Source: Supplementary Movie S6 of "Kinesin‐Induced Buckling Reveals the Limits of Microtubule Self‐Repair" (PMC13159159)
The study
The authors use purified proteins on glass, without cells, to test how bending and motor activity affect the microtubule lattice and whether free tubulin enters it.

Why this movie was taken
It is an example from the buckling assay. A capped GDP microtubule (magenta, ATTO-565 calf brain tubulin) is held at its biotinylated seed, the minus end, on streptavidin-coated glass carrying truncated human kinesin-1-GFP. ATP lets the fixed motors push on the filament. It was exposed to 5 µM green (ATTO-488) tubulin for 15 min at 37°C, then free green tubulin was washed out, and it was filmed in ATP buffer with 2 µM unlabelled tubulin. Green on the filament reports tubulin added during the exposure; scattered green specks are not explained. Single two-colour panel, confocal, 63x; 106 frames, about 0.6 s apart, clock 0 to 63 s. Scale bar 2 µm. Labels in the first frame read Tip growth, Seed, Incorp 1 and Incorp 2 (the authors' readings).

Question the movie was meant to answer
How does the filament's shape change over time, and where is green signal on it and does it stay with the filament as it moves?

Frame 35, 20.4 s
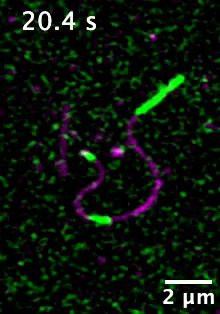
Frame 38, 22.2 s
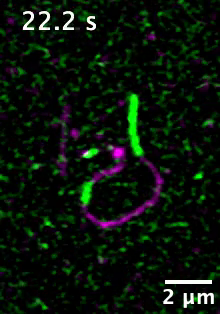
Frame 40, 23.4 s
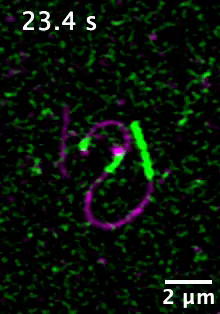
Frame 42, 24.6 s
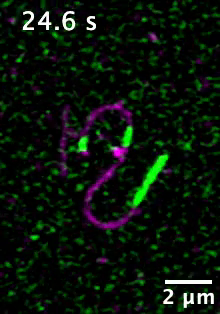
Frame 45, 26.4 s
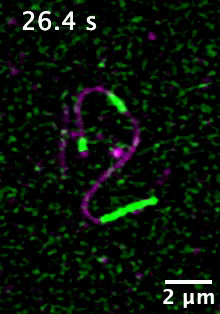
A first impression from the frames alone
The tethered end makes one full turn in a single sense, in bursts separated by a long plateau. Seen: the seed-side patch pivots about a nearly fixed ATTO-565 spot through about 360° in one net sense, and the free tip also ends about one net turn round the seed. The turn is uneven. The patch turns about 120° at 20.4-24.6 s, creeps with small wobbles until about 43 s, then turns quickly at 43-47 s and 54-59.4 s, mostly when the adjoining limb flips over or re-buckles. Inference: the short biotinylated seed acts as a swivel stepped by buckling events, so the anchored junction carries less bending than a clamped one would. The sense could come from chance, curvature history, lattice supertwist or off-axis stepping. In other work, pinned filaments driven by motors are known to rotate or beat.

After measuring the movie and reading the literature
Tethered microtubule end turns full circle in jerks
One microtubule glued to glass by one end and pushed by motor proteins turned its glued end once around in about a minute, mostly in three quick swings separated by pauses, so its tether was a pivot and not a rigid clamp; what made it pause was not tested.

The filament is held at its minus end by a short biotinylated seed while fixed kinesins push it toward that end. The question was whether the held end turns, and how.

What cannot be told comes first. This is one filament and one turn. Motors and seed bonds are not visible, so the cause of the pauses is untested.

What is seen: the green patch beside the seed moves on a circle of about 0.35 µm radius round a nearly stationary ATTO-565 spot and completes about 358° counter-clockwise. The turn is a staircase: 21 s at -22°, a burst of 107°, a creep of 35° over 18 s, a burst of 83°, 7 s at about 204°, and a burst of 131°. The patch's own long axis gives the same steps, and no reversal exceeds about 20°. Incorp 2 and the tip segment also end one turn further on, although the tip went back about 150° on the way. Dimmed frames fall in plateaus and no frames repeat. A rigidly clamped seed could not do this.

Is the pivot always free? In 1 of 3 plateaus, no: during the first 21 s the patch kept its direction (SD 4°) while Incorp 2 swung through more than 100° and the inner 0.3-0.6 µm stayed still while the outer filament swept. In the other two the nearby filament was itself quiet, so holding is not shown.

Motors stalled next to the pin are my preferred holder (0.45), with seed-glass bonds or a defect close behind (0.35). Measurements against a simple hold-and-release account: the one clean pre-burst bend, 76° clockwise, has the wrong direction for unbending to drive the counter-clockwise turn; the bend before the third burst was small; other windows were too noisy.

A seed turned fully in 1 of 5 other movies opened: one S2 clip, about 510° clockwise in 32 s with pauses. The opposite sense argues against fixed handedness, with n = 2. Other anchored ends swing or stay put by eye; most were not measured.

The source paper labels S2 clips 'pivoting around the seed' and 'spiraling', both 'less frequent', and shows this filament in Fig. 3b for its incorporation. I found no seed-angle measurement in the parts read; Methods and supplementary figure pages were not viewed. Its model fixes the seed's angle. The nearest paper opened, PMC12056559, simulates pinned filaments and names transient holding by stalled motors 'dynamic clamping'; there it gives reversals.

The finding is real but of a known kind. What is left as new is one measured microtubule trace, and a caution about the clamped boundary condition. Many filaments, with motor density and seed bonding varied separately, would decide what does the holding.

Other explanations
1. Extra biotin-streptavidin bonds or a nearby defect hold the direction and break: 0.35. For: plateaus at distinct angles; a second anchor is the usual explanation for beating (cited in PMC12056559). Against: repeated holds need bonds to re-form; but since only 1 of 3 plateaus is a shown hold, a single bond that broke at 21 s is enough. Not excluded.
2. Swivel that passively follows the limb: 0.2 overall. For: 2 of 3 plateaus have a quiet proximal limb. Against: the first plateau, when Incorp 2 swung by over 100° and the patch did not.
3. Intrinsic handedness (supertwist, off-axis stepping) sets the sense: 0.05. Against: the S2 spiral clip turns the other way, though n = 2 and image mirroring between clips was not checked. Turning in the plane need not involve twist about the filament axis.
4. Chance or curvature history sets the sense: 0.8 for the sense alone; compatible with the others.
5. Tracking, drift or splice artefact: below 0.02.
First reader's claim that the junction carries less bending than a clamped one: it follows for the full turn, but was not measured, and in the first plateau the base behaves as if clamped. 'Stepped by buckling events' was not established for every burst.

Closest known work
Nearest, opened: PMC12056559, a simulation of a filament pinned in position but not direction on fixed motors. Same: rotation about the pin, no preferred sense, motors near the pin reaching stall and transiently clamping direction before detaching. Differs: simulated, actin/myosin parameters, and clamping there leads to reversals (beating), not one-way steps. It expects the behaviour for microtubules and says it could be tested experimentally. Left as new: one measured microtubule-kinesin angle trace with a one-way staircase; not proof of the mechanism.
PMC13159159 (source, opened in part): pivoting and spiralling shown in S2, not measured in the parts read.
Bourdieu 1995, Sekimoto 1995 and Amos & Amos 1991 are known only as citations in PMC12056559 (spiralling, swirling and beating of pinned filaments); not opened, so a pausing pinned microtubule may already be described there.
PMC10912927 (Yadav 2024): not in the open collection, not opened.
PMC4569553: abstract only; rotation about the filament's own axis, a different motion.

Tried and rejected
Dimming, splice and drift artefacts: checked and rejected. Fixed handedness: the S2 spiral clip turns the opposite way. Permanently free swivel: rejected for the first plateau only; cannot be rejected for the other two. Bend build-up and release at each burst: not supported. Curvature tracing was too noisy in several windows (spread over 100°, e.g. frames 20-24, 60-66, 70-73, 96-97); the one clean window (frames 34-36) bends clockwise while the base then turned counter-clockwise, and the bend before the third burst was small. One-way motion of the whole filament: not so, the tip went back about 150°. Tests not possible here: motor density or seed-bond number varied separately; motors seen at the seed; seed angle in many filaments. Two further literature searches found nothing closer.

